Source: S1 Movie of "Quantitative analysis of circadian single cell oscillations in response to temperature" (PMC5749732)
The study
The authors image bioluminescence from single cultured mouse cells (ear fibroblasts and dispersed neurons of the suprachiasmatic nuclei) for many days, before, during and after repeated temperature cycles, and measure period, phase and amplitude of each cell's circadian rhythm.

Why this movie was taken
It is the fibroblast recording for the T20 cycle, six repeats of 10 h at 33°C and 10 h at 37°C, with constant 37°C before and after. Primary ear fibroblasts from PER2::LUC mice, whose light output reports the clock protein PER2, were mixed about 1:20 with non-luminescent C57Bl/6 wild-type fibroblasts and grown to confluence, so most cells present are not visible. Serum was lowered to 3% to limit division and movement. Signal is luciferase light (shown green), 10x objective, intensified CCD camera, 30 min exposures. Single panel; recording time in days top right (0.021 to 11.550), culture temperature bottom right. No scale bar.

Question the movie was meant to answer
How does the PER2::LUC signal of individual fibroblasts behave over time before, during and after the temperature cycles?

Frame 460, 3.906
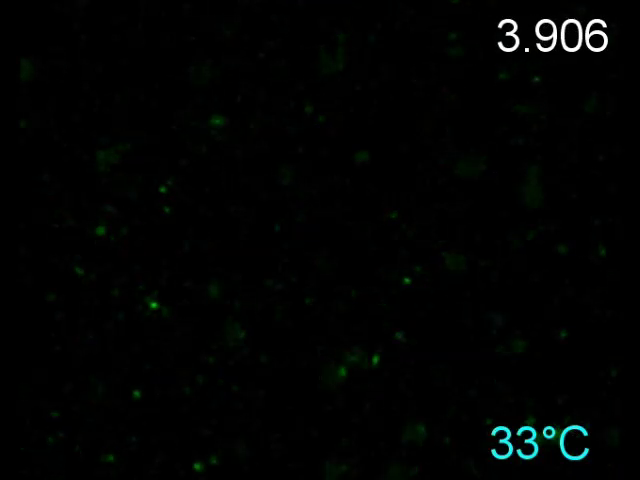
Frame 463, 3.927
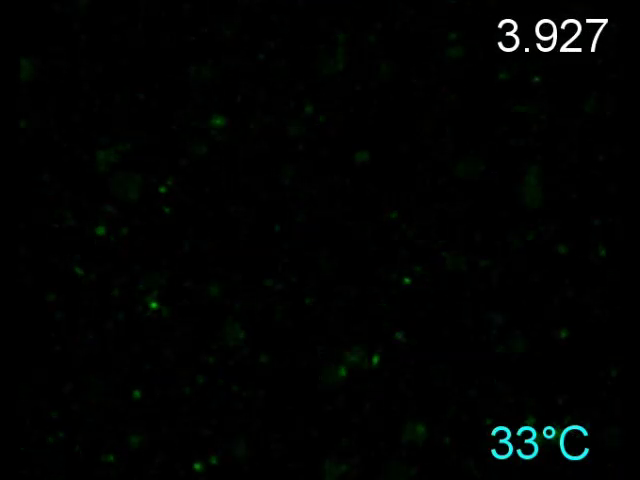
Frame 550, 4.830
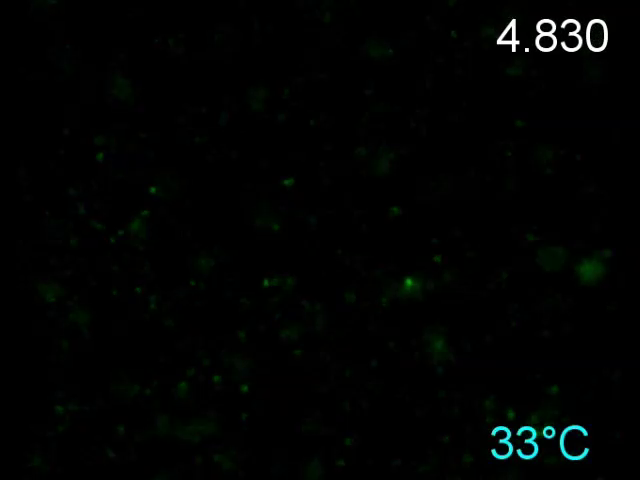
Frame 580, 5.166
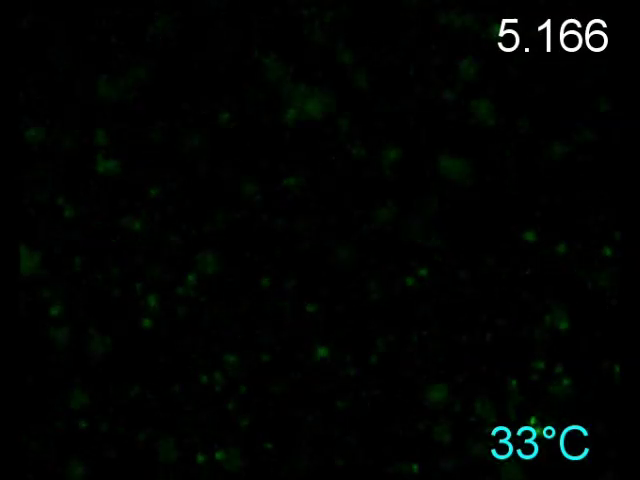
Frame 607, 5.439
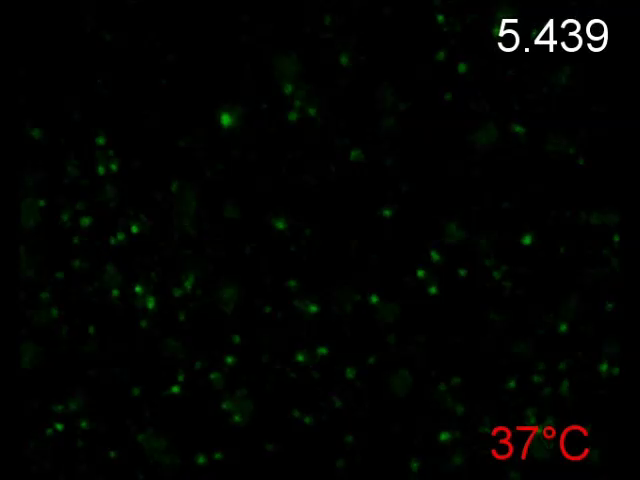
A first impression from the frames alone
The waves run slightly faster than the printed temperature labels, so the labels may slip against the true temperature. In the kymograph each 33/37°C block lasts about 42 file frames. That is about 21 half-hour time stamps, or 10.6 h on the movie clock, although the protocol says 10 h. The PER2::LUC highs in the notes (5.42, 6.30, 7.18, 8.02, 8.86) are about 21, 21, 20 and 20 h apart, so they move from about 4.5 h to 2.5 h after the labelled warming. A clock with a longer own period under a short cycle would be expected to settle late, not creep earlier (established entrainment logic). One explanation is a counting error: 21 stamps per half cycle instead of 20, with the waves really locked to 20 h. The labels would then be up to about 5 h late by the last cycle, and the late-cycle evidence that rises precede warming would weaken. Others are a fast movie clock (the summary's reading), or a true phase advance during slow entrainment. The earliest warmings (5.23, 6.11) coincide with the steepest rise, as expected if label error is still small there.

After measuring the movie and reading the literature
Movie temperature labels probably run late
The warm and cold captions on this movie last 21 half-hour images each instead of the programmed 20, so by the last warming they are probably about five hours late, and the cells' apparent drift to earlier peaks is then a captioning error rather than biology.

The test that would settle this, captions against the temperature log or raw timestamps, could not be run, and a second-movie check of my position marker did not confirm it. What follows is strong on the captions and inferential on the cause.

Fibroblasts with a clock of about 24 h, pushed by a 20 h temperature cycle, should settle with a late peak. By this movie's captions they instead creep earlier, from 4.7 to 2.3 h after warming between cycles 3 and 6 (change -2.4 h, CI -3.2 to -1.4). This is whole-field light in one culture.

The captions switch every 21 images in 11 of 11 intervals, 10.5 h at 30 min, although the title card and Methods say T20. Captions are too long in 3 of 3 movies: 25 per half cycle for 24 in T24, 41 per cycle for 40 in the SCN movie. An inclusive count explains two of three; the SCN pattern needs something more. The day counter appears to be image number times a rounded constant, so it cannot check them.

The paper's figures plot the programmed schedule wherever I measured it. Fig 4A dense matches the SCN movie in onset and length, yet its bands are 20.0 h apart where that movie's captions give 20.5 h. For the present movie no matching figure trace was found.

With switches every 20 images, the peaks move from 3.2 h to 8.0, 7.9 and 7.8 h after warming and stay there. That is ordinary settling, and it agrees with the late-warm clustering in Fig 2C.

The image also shifts along y, mainly during the cycles (displacement SD 0.40, 1.07, 0.14 px before, during, after). Its best half cycle is 19.9-20.3 images in 7 of 7 overlapping subsets, and 20.21 +/- 0.30 from edges. Movement of the dish with heating is a guess. The fits are modest, 20.5 is nearly as good, the shift differs between top and bottom, and its maxima lie close to the light peaks, so it is not proven independent. In the SCN movie the all-spot estimates were 20.5 and 20.8.

Other evidence runs against a clean 20: most light landmarks repeat every 40.9-41.2 images and harmonic fits prefer 42 to 40. The paper's own During mean of about 20.6 h and its partial entrainment could account for that, but a half-sized slip remains possible.

I put 0.85 on captions slipping late, 0.70 on the full 20-image schedule. Then the last warming caption is about 5.5 h late, and late rises that seem to precede warming by 2.6 h follow it by about 3 h. The figures use 20 h, so I see no sign that the published analysis is affected. This is a caution for reusers, not a new clock behaviour.

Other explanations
Captions right, images really about 28.6 min apart: 0.09. FOR: S1 needs 28.6 and S2 28.8 min, nearly one value; harmonic light fits prefer 42 to 40. AGAINST: Methods state 30 min exposures; S3 would need 29.3 min; S1 image shift is nearer 40; Fig 4A fits 30 min per image.

Captions right and the programme really 10.5 h: 0.04. FOR: 11 of 11 equal intervals. AGAINST: Methods, title card, figure bands.

Other reasons for captions being right: 0.02. In all three cases the late phase advance would be a real transient.

Smaller slip (true half cycle about 20.5 stamps): 0.15, counted within the 0.85. FOR: light landmarks at about 40.9-41.1 per cycle; image-shift R2 0.53 at 20.5 against 0.54 at 20.0. AGAINST: Fig bands at 20 h.

Codec or display artefact as the cause: rejected for the captions (exact); keyframes recur every 30 stamps, unlike 40-42.

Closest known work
Nearest paper opened: PMC5749732, the source. Same: the experiment, 20 h bands, partial entrainment, peaks late in the warm phase. Left as new: only that the movie captions disagree with that schedule, a caution rather than biology. No other paper was opened.
Seen in search only: PMC3315561 (six-week PER2::LUC fibroblast imaging), PMC12341955 (model of temperature entrainment), PMC7199094 (simple entrainment models). A search for caption or frame-timing errors found nothing relevant.

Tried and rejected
Light steps at switches: unusable, codec freezes dim spots and refreshes every 30 stamps. Frame-to-frame centroid drift: only monotonic catch-up steps. Per-tile periods (longer than 42) and per-tile phases: noisy; per-tile lags under captions drift only slightly, 4.7 to 3.6 h between cycles 3 and 6. Two scripts failed on errors and were replaced. S3 image shift as a second test: did not confirm. S2 light: too few cells. Matching S1 to a figure trace: no match; Fig 3A right is about 4 stamps off in onset.

